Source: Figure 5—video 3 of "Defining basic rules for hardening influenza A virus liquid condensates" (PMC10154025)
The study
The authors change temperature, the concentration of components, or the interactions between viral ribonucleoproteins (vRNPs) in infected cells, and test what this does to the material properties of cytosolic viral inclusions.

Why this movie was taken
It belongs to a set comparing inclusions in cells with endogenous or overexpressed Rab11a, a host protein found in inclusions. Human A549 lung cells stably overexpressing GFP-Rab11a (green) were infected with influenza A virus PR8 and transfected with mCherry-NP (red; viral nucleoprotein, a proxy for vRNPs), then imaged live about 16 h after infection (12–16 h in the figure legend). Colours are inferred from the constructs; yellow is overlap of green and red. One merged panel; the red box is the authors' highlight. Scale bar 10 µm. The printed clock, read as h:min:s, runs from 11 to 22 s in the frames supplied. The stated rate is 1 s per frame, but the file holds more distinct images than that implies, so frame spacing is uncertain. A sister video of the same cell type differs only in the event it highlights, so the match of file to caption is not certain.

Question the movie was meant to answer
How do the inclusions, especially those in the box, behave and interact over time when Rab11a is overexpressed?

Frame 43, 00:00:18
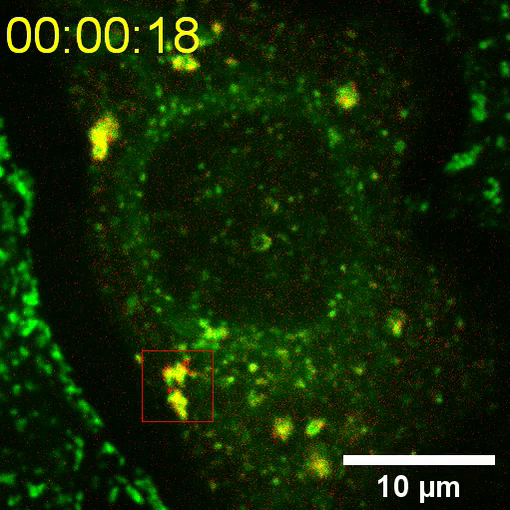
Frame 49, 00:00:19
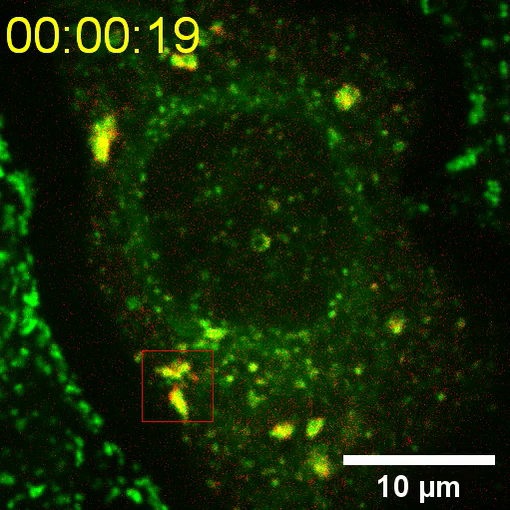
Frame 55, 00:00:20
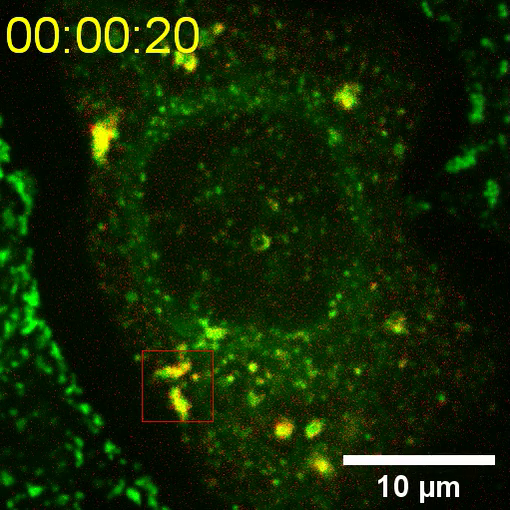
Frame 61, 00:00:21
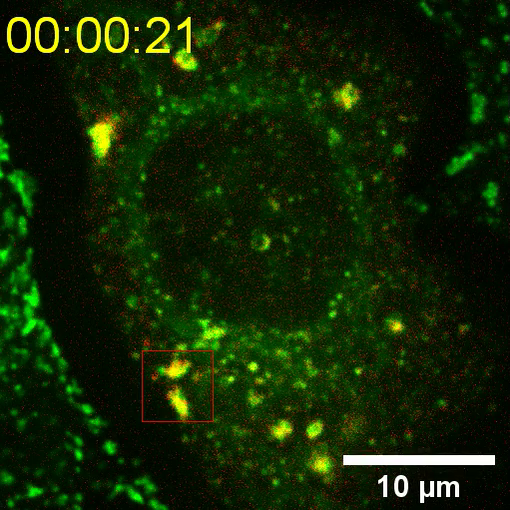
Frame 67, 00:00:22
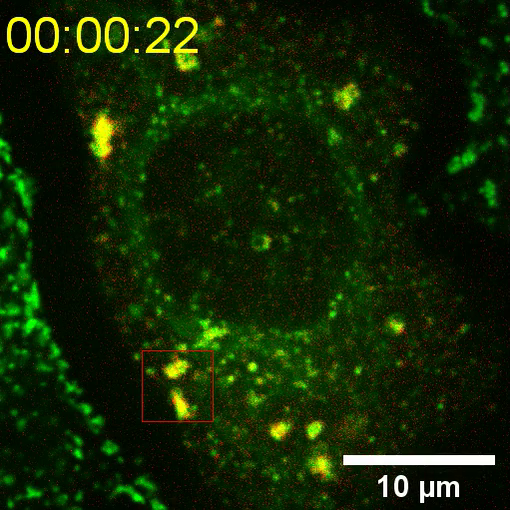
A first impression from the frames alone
The upper daughter spreads crosswise to the split axis after parting, then gathers up within about two seconds. Seen: from 18 to 20 s the upper piece changes from a lobe into a ragged bar and then a slanted rod roughly perpendicular to the original long axis. By 22 s it is compact again, while the lower piece stays elongated along the old axis. Established: a drop released from axial tension should retract along that axis, not stretch at right angles. Inference: a second, differently oriented pull acted on the upper piece, for example motors on a crossing microtubule or wetting along an ER tubule. Its later compaction suggests that this load was released. Opposite responses in daughters of one body point to local attachments rather than bulk material properties.

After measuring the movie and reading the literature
Half of a splitting viral droplet briefly widens
In one splitting droplet of influenza genome material, the upper half widened sideways into a bar for about two seconds and then partly gathered up, while the lower half stayed a rod; the cause was not imaged, and such droplets are already known to deform easily.

The cause comes first because it is untested. No microtubule, ER or volume data exist for this cell, and the only other fission I could measure does not show the effect. What is seen is one event in one inclusion of one cell: 1 of 2 measured fissions.

Influenza inclusions are soft bodies of viral ribonucleoprotein and Rab11a membranes. Here a two-lobed inclusion parts at about 18 s. Its upper half goes from nearly round (aspect ratio 1.19 at 17 s) to 1.48, 2.00 and 2.61 at 18-20 s, then 1.66 and 1.49. It widens from about 1.4 to 2.3 um and narrows to 1.7. The lower half keeps its angle and an aspect ratio of 1.95-2.31, so the halves lie roughly at right angles. Both channels and thresholds from 90 to 180 show the bar. Drift is at most 0.2 px, and eight other bodies never change by more than 0.34 in one second. The file holds only 12 distinct images, so this rests on five time points.

Several measurements narrow the claim. Widening begins with the parting, not after it. The 18 s piece is forked and includes neck material. The longest moment is 20 s at low thresholds but 19 s at high ones. The regathering is partial. Window signal is steady only at 19-21 s, 13-18% above 17 s at 18 s, and peak green dips about 9% while the bar exists. Tilt or folding of a lobed cluster is therefore not excluded. Specks sit beside the bar.

A local load, from a track, membrane or neighbour, is my best guess at about even odds. The argument that the drop ought to have retracted along the axis fails, since the upper lobe was not visibly stretched before. 'Release of load' and 'attachments rather than bulk properties' go beyond one event.

Repetition is poor. In video 1 a small inclusion divides, and its daughters stay at aspect ratios of 1.07-1.50 with no bar, though they are tiny and hard-thresholded. I identified no fission to measure in the other four movies.

Figure 5A prints this event at 18, 19 and 22 s, with the bar, as fission; the passages read do not discuss its shape. Video captions 3 and 4 appear swapped. The nearest paper opened, PMC6456594, already reports easy deformation, nocodazole-sensitive division, re-rounding and sliding on or with ER. What remains new is one example of daughters lying crosswise. Interest is low.

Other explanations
1. Passive rearrangement of a lobed cluster: neck remnant and side lobes fold in and look like a bar. For: forked at 18 s (solidity 0.71), signal highest then, bright core longest already at 19 s. Against: outline at thresholds 90-110 is longest at 20 s, after the fork is gone; height falls from 28 to 18 px. About 27%.
2. Tilt or turning out of the plane. For: single plane; peak green falls about 9% at 19-20 s and recovers, which thinning or defocus would both give. Against: window signal is steady at 19-21 s and the lower piece and the cell do not change together with it. Not excluded. About 15%.
3. Neighbouring specks aligning with the piece. For: specks on both sides, raised window signal at 18 s. Against: the bright core itself is a bar at threshold 180. About 6% alone, probably a contributor.
4. Noise, drift, repeated frames or channel lag. Against: both channels and thresholds 90-180 agree; drift at most 0.2 px; repeats were removed. About 2%.

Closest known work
Nearest: PMC6456594 (opened by passages): same inclusions deform easily, divide and fuse, re-round, trade small material, slide on or with ER; nocodazole strongly reduces fusion/fission. Left as new: only that in one fission one daughter briefly lay across the other; passages read give no daughter orientation.
PMC10695400 (opened by passages): ER-supported fission/fusion, hopping on and off microtubules, tubular inclusions without ATG9A. Differs: no shape after a split.
PMC10088059 (opened by passages): ER tubules mark where P-bodies and stress granules divide. Differs: other granules, split site.
PMC6946661 (opened by passages): GFP-Rab11A spots merge and split with stalling. Differs: small foci, no shape.
PMC3946384 (opened by passages): vRNA foci fuse or meet briefly. Differs: no shape.
PMC8514506 (opened by passages): in vitro droplet fusion takes about 30 ms to 1.8 s; context only.
PMC9106579 (not opened; search abstract): filament adhesion to stress granules.

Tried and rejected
Automatic tracking for shape-change rates: steps above 0.6 in aspect ratio were 5 of 113 here, 2 of 173 in video 4, 10 of 485 in video 1, 16 of 159 in video 2, 7 of 197 in Figure 6 video 1, 145 of 2719 in the nocodazole movie. Only two tracks here hold such steps, the event and the perinuclear structure, whose area jumps with threshold merging. Different display scaling, thresholds and sizes make these counts unfit as a nocodazole control; they do not show that nocodazole removes shape changes.
My earlier statements that signal stays steady throughout, and that lengthening to 20 s argues against a passive drop, were narrowed after a check. My earlier statement that no other movie showed a two-lobe split was wrong: video 1 has a small fission.
A first crop cut off the upper piece and first control coordinates were wrong; redone. One search returned only spindle papers.

